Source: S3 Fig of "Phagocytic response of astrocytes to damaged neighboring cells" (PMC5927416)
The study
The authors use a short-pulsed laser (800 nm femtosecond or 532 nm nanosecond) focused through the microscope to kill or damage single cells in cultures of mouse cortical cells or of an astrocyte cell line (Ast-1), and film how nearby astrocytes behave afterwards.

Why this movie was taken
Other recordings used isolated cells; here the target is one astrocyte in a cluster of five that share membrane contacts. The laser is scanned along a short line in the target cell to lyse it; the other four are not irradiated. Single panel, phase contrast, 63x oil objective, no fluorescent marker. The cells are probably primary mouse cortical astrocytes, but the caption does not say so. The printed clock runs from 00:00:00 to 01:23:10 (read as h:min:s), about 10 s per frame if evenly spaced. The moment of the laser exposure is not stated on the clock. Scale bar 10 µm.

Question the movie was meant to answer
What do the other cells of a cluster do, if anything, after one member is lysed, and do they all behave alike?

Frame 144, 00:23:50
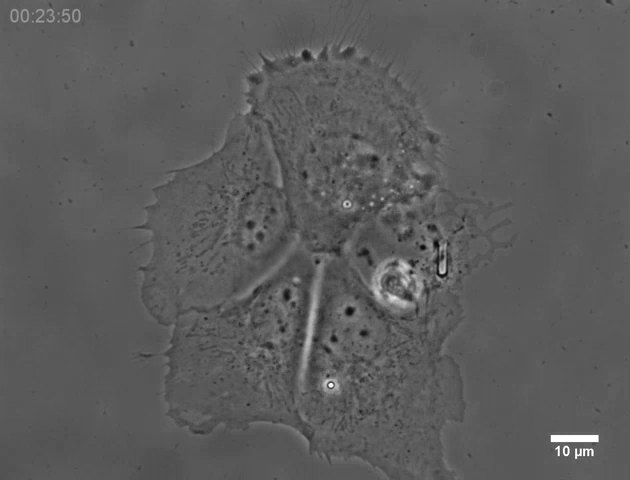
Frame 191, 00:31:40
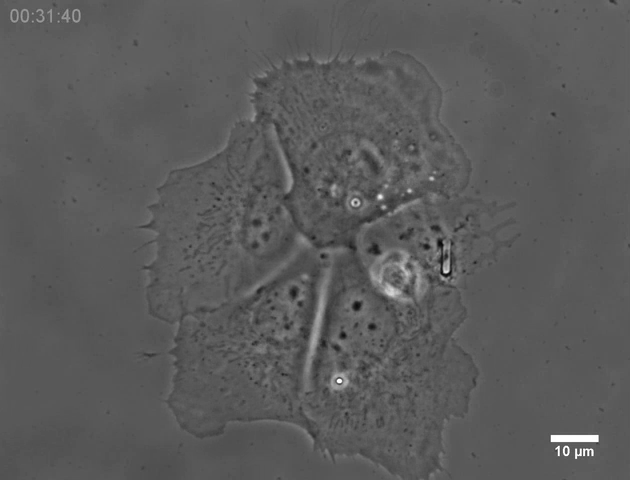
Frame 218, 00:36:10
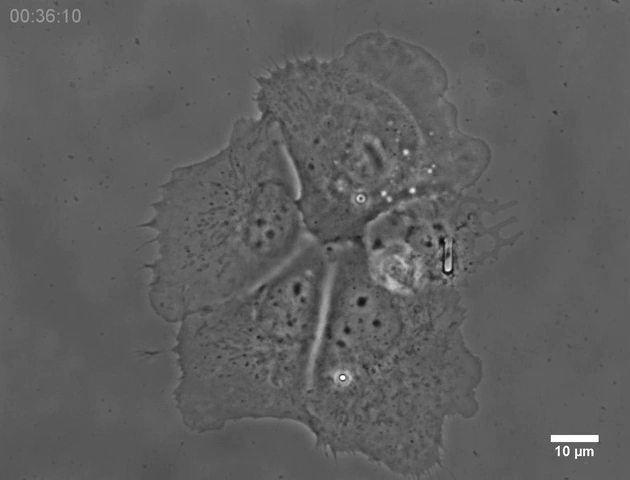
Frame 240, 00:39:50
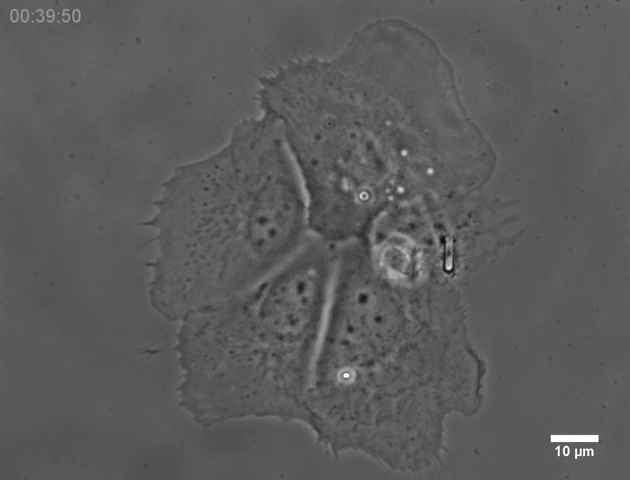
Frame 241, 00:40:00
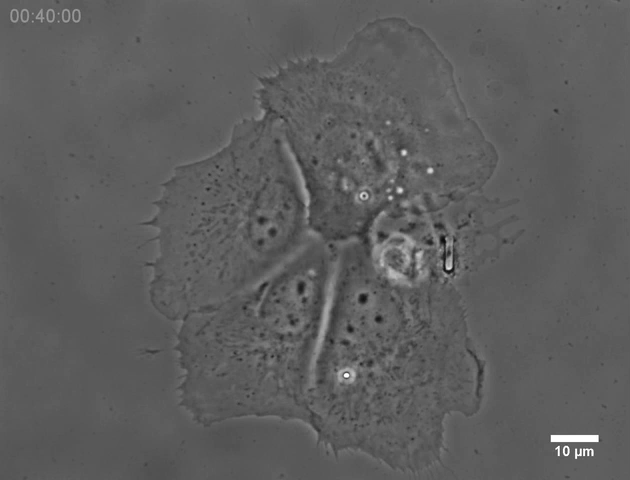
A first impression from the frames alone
The corpse is hauled several micrometres toward the top astrocyte after a tether at its lower tip is lost. The condensed nucleus first drops toward the lower-right cell. From about 00:21 to 00:52 it then moves roughly 7 µm toward the top cell, measured by eye against the scar. My notes logged this only as small separate shifts. The corpse moves farther than the lower-right cell's own ring-like refractile spot (about 4 µm in the same sense over the whole movie), so it appears to be carried relative to the living cells. A dark streak at its lower tip, anchored near the lower-right cell around frames 115-172, is no longer evident by frame 286. The top cell's thin flap is seen over the upper corpse territory from about frame 241, during the move. Inference: retrograde actin flow or a phagocytic cup in the top cell pulls the remains once a lower adhesion fails. This could be attempted engulfment that transports the corpse without internalising it.

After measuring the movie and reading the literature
A dead cell's remains shift toward a neighbour
In one film of one astrocyte cluster, the condensed remains of a laser-killed cell rise slowly at first, then slide faster for about 14 minutes and end against the edge of a living neighbour; what drives the slide was not tested.

What cannot be tested comes first. There is one corpse in one cluster, unlabelled, and no other cluster movie. Neither the force that moves the remains nor whether they are internalised can be read from phase contrast.

The motion is real. Against the laser scar, the remains of the lysed astrocyte move 7.2 µm toward the top cell between frames 129 and 300, more than five of five landmarks in living cells (1.3 to 2.9 µm). Thresholding gives 9-9.5 µm, partly because the bright outline gathers other material. The ramp is smooth through refocusing.

Two facts temper it. The corpse had first sunk about 3 µm, so much of the travel is a return; net shift from the freshly lysed position is about 2-4 µm. And the motion has a slow and a fast part. By template the corpse moves with the lower-right nucleus until frame 202 (196-208), then leaves it at 0.28 µm/min until about 286. The threshold centroid confirms the speed-up but is already about 1 µm ahead by frame 198, so the switch is less sharp than one tracker says.

The first reader's cause is only partly supported. The corpse is carried relative to the living cells. In the fast part, however, the tracked border with the top cell stays put, two granules near it move 1.5 and 2.5 µm, and the corpse nucleus 5.7 µm. That looks like a remnant compacting against a fixed border. Counter-evidence: another track of the second granule gives about 4 µm, and shows it outrunning the corpse in the slow part; several of these tracks are weak; the border patch may have locked onto the halo; and the top cell's nucleolus moves about 1.2 µm in the same direction. A pull by a hidden sheet, a push by the lower-right margin and contraction of the remnant all remain open.

The streak exists. Most of it fades by about frame 145 with no change of speed; its last trace goes at about 184-192, before the speed-up, in a stretch that goes out of focus, and a second line outlasts it. Release is possible, not shown.

Elsewhere, one of four inspected movies (S7) shows a corpse carried after contact; the S1 corpse hardly moves although its neighbour touches it.

The paper's Fig 3 shows the corpse at different heights without comment. Dragging of whole corpses by astrocytes was published in 2012 (PMC3312890). What is left is one measured example of a known behaviour.

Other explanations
1. Top cell pulls by retrograde flow or a phagocytic cup (first reader), 0.25. For: the corpse ends beside it; its flap spreads from about frame 186 and reaches the upper remnant at about 236-248, during the move; its nucleolus and ring spot move about 1.2 and 0.7 µm in the same direction in phase two. Against: the tracked border does not move inward and nearby vesicles show 0 to -0.6 µm net (weak tracks); the speed-up precedes clear overlap. Needed test, not possible here: membrane and actin labels, Rac or myosin inhibition.
2. Lower-right cell's advancing margin pushes, 0.2. For: it fills the ground without a visible gap. Against: its nucleus and tracked cytoplasm move only 1.2-1.9 µm in phase two, so only its thin margin could push. Not separable here.
3. Release by tether failure as the trigger (compatible with any of the others), 0.2. For: the last trace of the streak is lost at about 184-192, before the change at 202. Against: most of the streak had faded by about 145 without a speed change; upward motion had already begun; no recoil jump; defocus hides the moment; a second thin line outlasts the speed-up.
4. Drift, focus or changing outline only, 0.04. Scar and living-cell landmarks argue against it; changing outline does explain part of the difference between 7 and 9 µm.

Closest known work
Nearest, opened in passages: PMC3312890 (Lööv 2012). Astrocyte processes adhere to dead cells before 'dragging the dead cells towards the cell body', then engulf them. Same: astrocytes move whole corpses. Differs: free-floating corpses after scalpel injury. Left as new: only a measured track of one adherent corpse between two neighbours, with a speed-up around frame 200.
PMC5927416 (source, opened): pulling stated only for neurite debris.
PMC7481337 (same laboratory, passages opened): lamellae and calcium toward debris; no corpse transport in the passages read.
Openings only, not read: PMC7686466, PMC13522565, PMC7262594.

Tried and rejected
Drift or refocusing as the cause: rejected using scar and landmarks. A sharp switch from zero to full separation: narrowed, because the threshold centroid does not show zero separation beforehand. Right-margin registration returned zero and was not used, since fixed dust may dominate. Streak index: weak, as its box includes the corpse tip and focus falls at the same time. Dense optical flow: a lead only, as it smooths across edges. Granule B: two tracks disagree. S7 tracker: failed late, correlation down to 0.18, with a stage shift.

